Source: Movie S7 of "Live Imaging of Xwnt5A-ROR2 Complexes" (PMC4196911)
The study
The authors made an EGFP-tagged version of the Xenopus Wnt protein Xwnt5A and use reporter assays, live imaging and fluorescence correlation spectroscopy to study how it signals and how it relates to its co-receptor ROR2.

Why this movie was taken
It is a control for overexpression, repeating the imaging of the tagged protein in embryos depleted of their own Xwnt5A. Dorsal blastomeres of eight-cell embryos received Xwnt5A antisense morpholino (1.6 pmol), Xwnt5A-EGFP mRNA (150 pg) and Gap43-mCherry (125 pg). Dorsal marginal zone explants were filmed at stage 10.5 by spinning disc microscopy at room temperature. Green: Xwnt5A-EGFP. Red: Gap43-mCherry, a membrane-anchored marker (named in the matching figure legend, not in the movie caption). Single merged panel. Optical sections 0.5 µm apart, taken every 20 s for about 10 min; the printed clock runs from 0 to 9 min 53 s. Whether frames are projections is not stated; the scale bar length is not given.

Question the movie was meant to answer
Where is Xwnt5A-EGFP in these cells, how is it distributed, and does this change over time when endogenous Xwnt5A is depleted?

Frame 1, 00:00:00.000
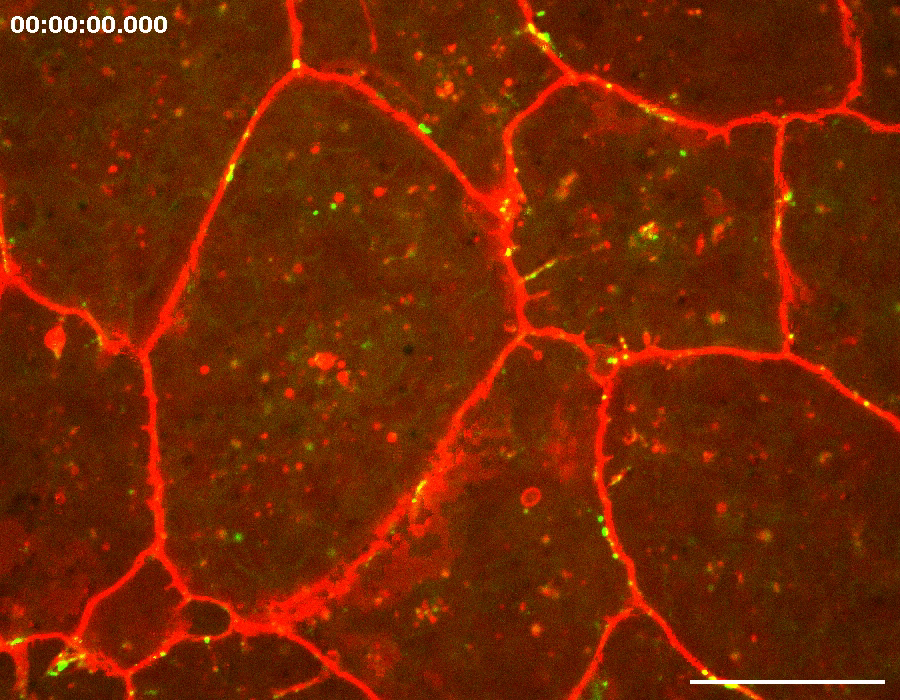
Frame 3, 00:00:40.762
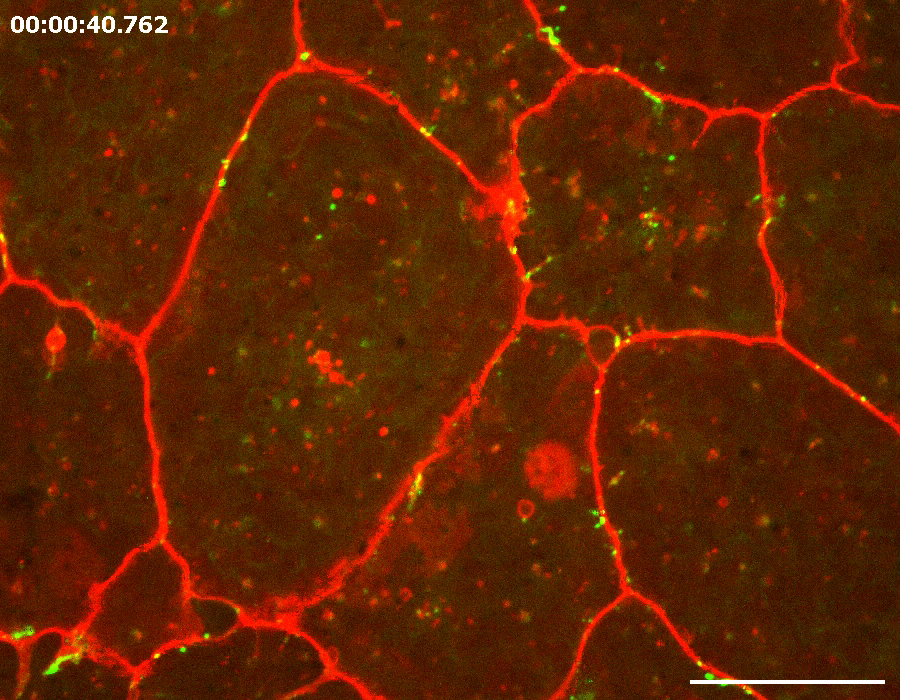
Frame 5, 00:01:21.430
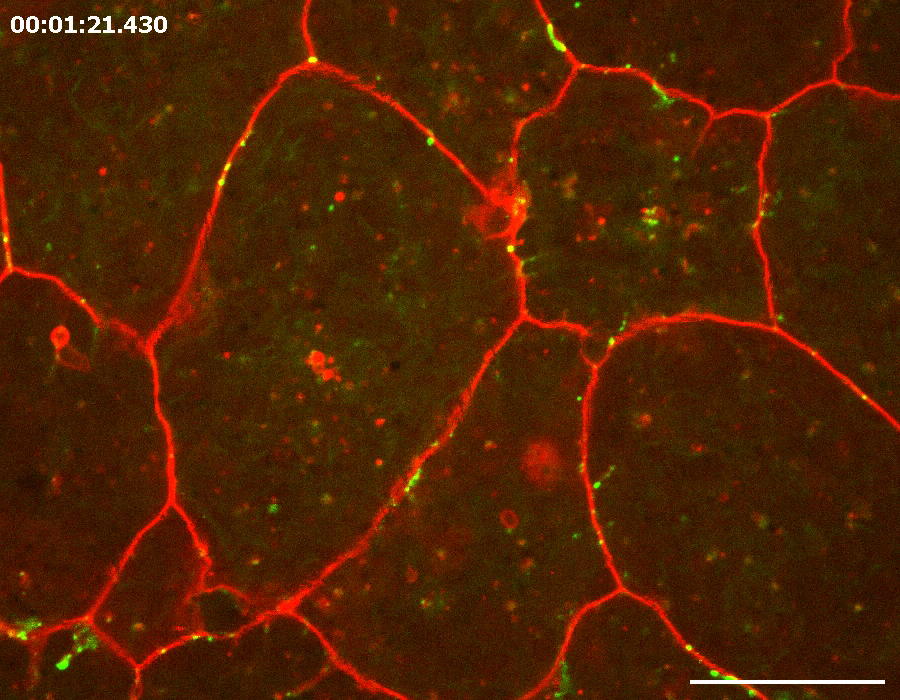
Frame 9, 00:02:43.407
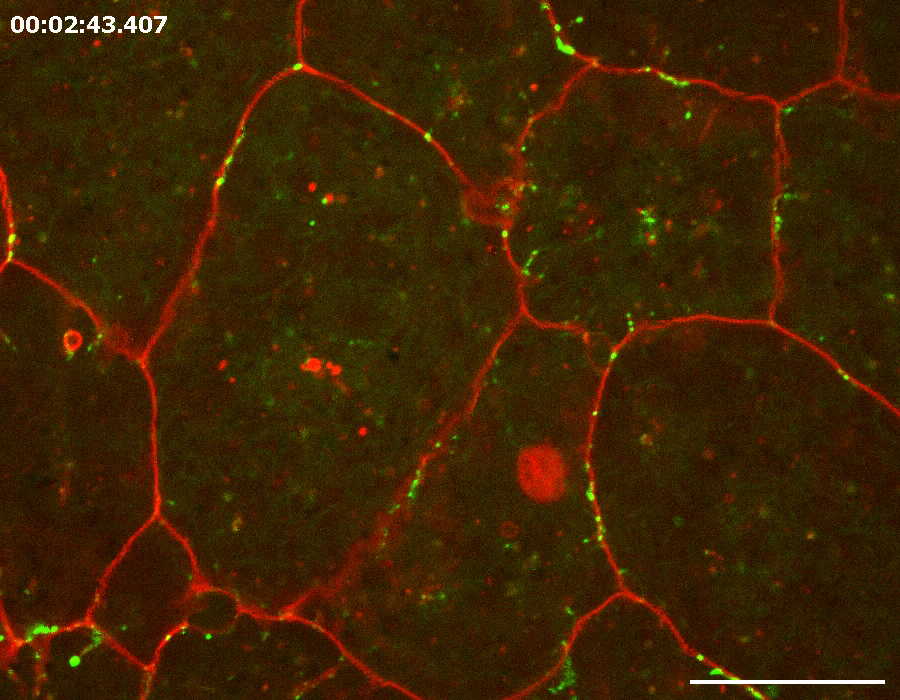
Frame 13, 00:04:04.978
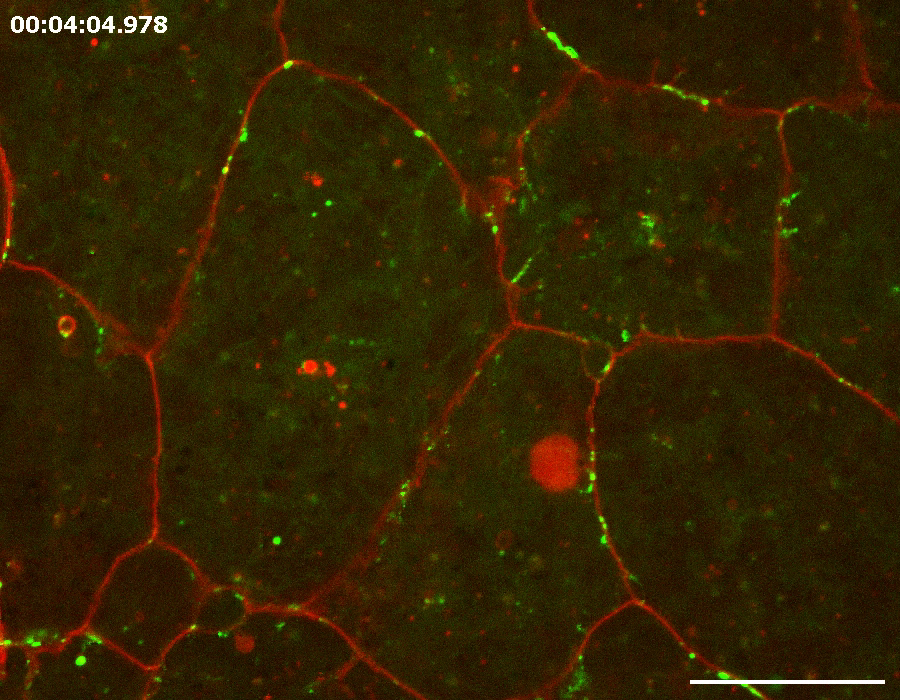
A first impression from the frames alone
One contact site repeatedly puts out Wnt-bearing processes, and their side alternates. Seen: in frames 1-7 a Wnt-bearing process or punctum lies on the right-hand neighbour's side. In frames 18-22 Wnt puncta and a short process lie on the lower cell's side. In frames 25-29 branched Wnt processes are again on the right-hand neighbour's side, and in frame 30 the signal collapses onto the border. Known: Wnts can travel on filopodia-like cytonemes. Inference: the interface itself may be a lasting Wnt and protrusion platform used by both cells in turn. Alternatively, one ligand pool may be handed back and forth, or one mobile process may swing through the intercellular cleft. The notes treat these as separate events, but the same short stretch hosts them all.

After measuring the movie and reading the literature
Wnt cluster swaps sides at one cell border
At one border between two frog embryo cells, bright clumps of a tagged Wnt protein, one of them on a thin membrane finger, lie first over one cell, then the other, then the first again; in one of two side changes a single clump seems to have crossed, and nothing shows the two cells taking turns to extend fingers.

First, the tests that are missing or went against the idea. Who owns the processes cannot be tested, because both cells carry the same colours, and there is no depth information. The test for a special, alternating site came out weak. With off-border set at 5 px, both sides were occupied for at least five frames in 3 of 6 bins on this border against 2 of 42 on eight others; at 9 px it is 1 of 6 against 1 of 42. Three alternating runs occur in 1 focal bin and 2 bins of another border at 5 px, and in no focal bin at 7 or 9 px. The site was picked after seeing it.

What is seen, at one border: three episodes and two side changes. Green summed over a hand-chosen 60 px stretch is right-biased in frames 4-7, left-biased in 8-23, mixed in 25-27 and right-biased in 28-29; about 90% is back on the border in frame 30. Automatic 35 px bins do not reproduce right-left-right in any single bin, so the sequence belongs to the stretch, not to a point.

In the first change, a Gap43-positive rod with a bead at its base shortens into that bead in frames 7-8; the bead settles on the border and is then displaced to the lower-cell side. Links are well separated in frames 5-8, ambiguous in frame 9, reasonable to frame 19 and weak afterwards. In the second change, the right-hand arms grow at least partly from another cluster about 30 px away. In frames 4-9 a left-hand process stood lower on the same border, so the sides were also occupied together.

In Movie S8, none of 52 bins had signal on both sides, although the detector found off-border spots there. In S10, 3 of 30 bins were two-sided but none alternated; its red channel is ROR2, not Gap43. One field per condition cannot separate morpholino, focal plane or explant.

The best account for this border is mobile Wnt clusters on short filopodia that end up on either side. Filopodial identity after frame 8 is inferred: no convincing membrane shaft is measured later. Focus or overlap remains a real rival.

The paper reports mobile clusters, occasional cytoplasmic appearance and filopodial-tip Wnt in cultured cells, but not this behaviour. Zebrafish Wnt8a-Ror2 clusters already initiate cytonemes, Wnt8a is released on retraction and Wnt5b-Ror2 is handed over. What is left is one bead that survives retraction and changes side.

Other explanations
1. Lasting platform used by both cells in turn: about 7%. The test for a special site came out weak. For: both sides occupied at least 5 frames each in 3 of 6 focal bins against 2 of 42 on eight other borders. Against: this falls to 2 of 6 vs 1 of 42 at 7 px and 1 of 6 vs 1 of 42 at 9 px. Three-run alternation is 1 of 6 focal vs 2 of 42 (both on another border) at 5 px, 0 vs 0 at 7 px, 0 vs 1 at 9 px. The site was chosen after the fact and neighbouring bins are correlated. Three random sides alternate 1 time in 4. Roots differ by about 30 px and both sides were occupied together in frames 4-9. Both cells carry the same colours, so ownership is untestable.
2. Ligand transfer from cell to cell and back, including endocytosis: about 10%. For: published Wnt5b-Ror2 handover; left puncta without a visible shaft. Against: no ownership or endosome marker; signal returns to the border; mass rises from about 7,700 to 27,000, partly because clusters slide in, so it is not a conserved parcel.
3. Focus, tilt or overlapping cell edges make clusters look left or right: about 20%. For: thick saturated early borders, early drift, unstated projection, result sensitive to the offset threshold. Against: neighbouring clusters on the same border do not shift together, and a discrete shaft about 20 px long is seen in frames 5-6.

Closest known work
Nearest: PMC6086664 (opened by passage): in zebrafish, Wnt8a-Ror2 clusters at the producing-cell membrane initiate cytonemes and decorate the tips. Same: a membrane Wnt cluster associated with a filopodium. Differs: one-way delivery from labelled clones; no side change found in the passages read. Left as new: one Xenopus Wnt5A bead that survives retraction and is then found on the other side of the border.
PMC3888416 (opened by passage): Wnt8a puncta on donor filopodia, released on retraction. Differs: zebrafish, mosaic donors.
PMC10764289 (opened by passage): cytoneme handover of Wnt5b-Ror2 within about 4 min. Differs: ownership known, directed transfer.
PMC8139832 (opened by passage): Wnt8 puncta in Xenopus gastrulae persist 30 min; linked to heparan sulfate clusters. Differs: no protrusions described in the passages read.
PMC4196911 (source, opened).

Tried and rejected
Phase-correlation registration locked onto the fixed scale bar and was replaced. A whole-field watershed gave spurious cells, so hand-placed borders were used. A threshold of 2 or more frames per side (15 of 48 bins in S7) was too close to cytoplasmic background. A single conserved pool was rejected because total mass grows. Alternation as a special property of this site was rejected: three-run alternation also occurs on another border and vanishes here at stricter offsets. In S10 the red channel is ROR2, which co-clusters with the ligand, so the traced border is biased toward clusters.

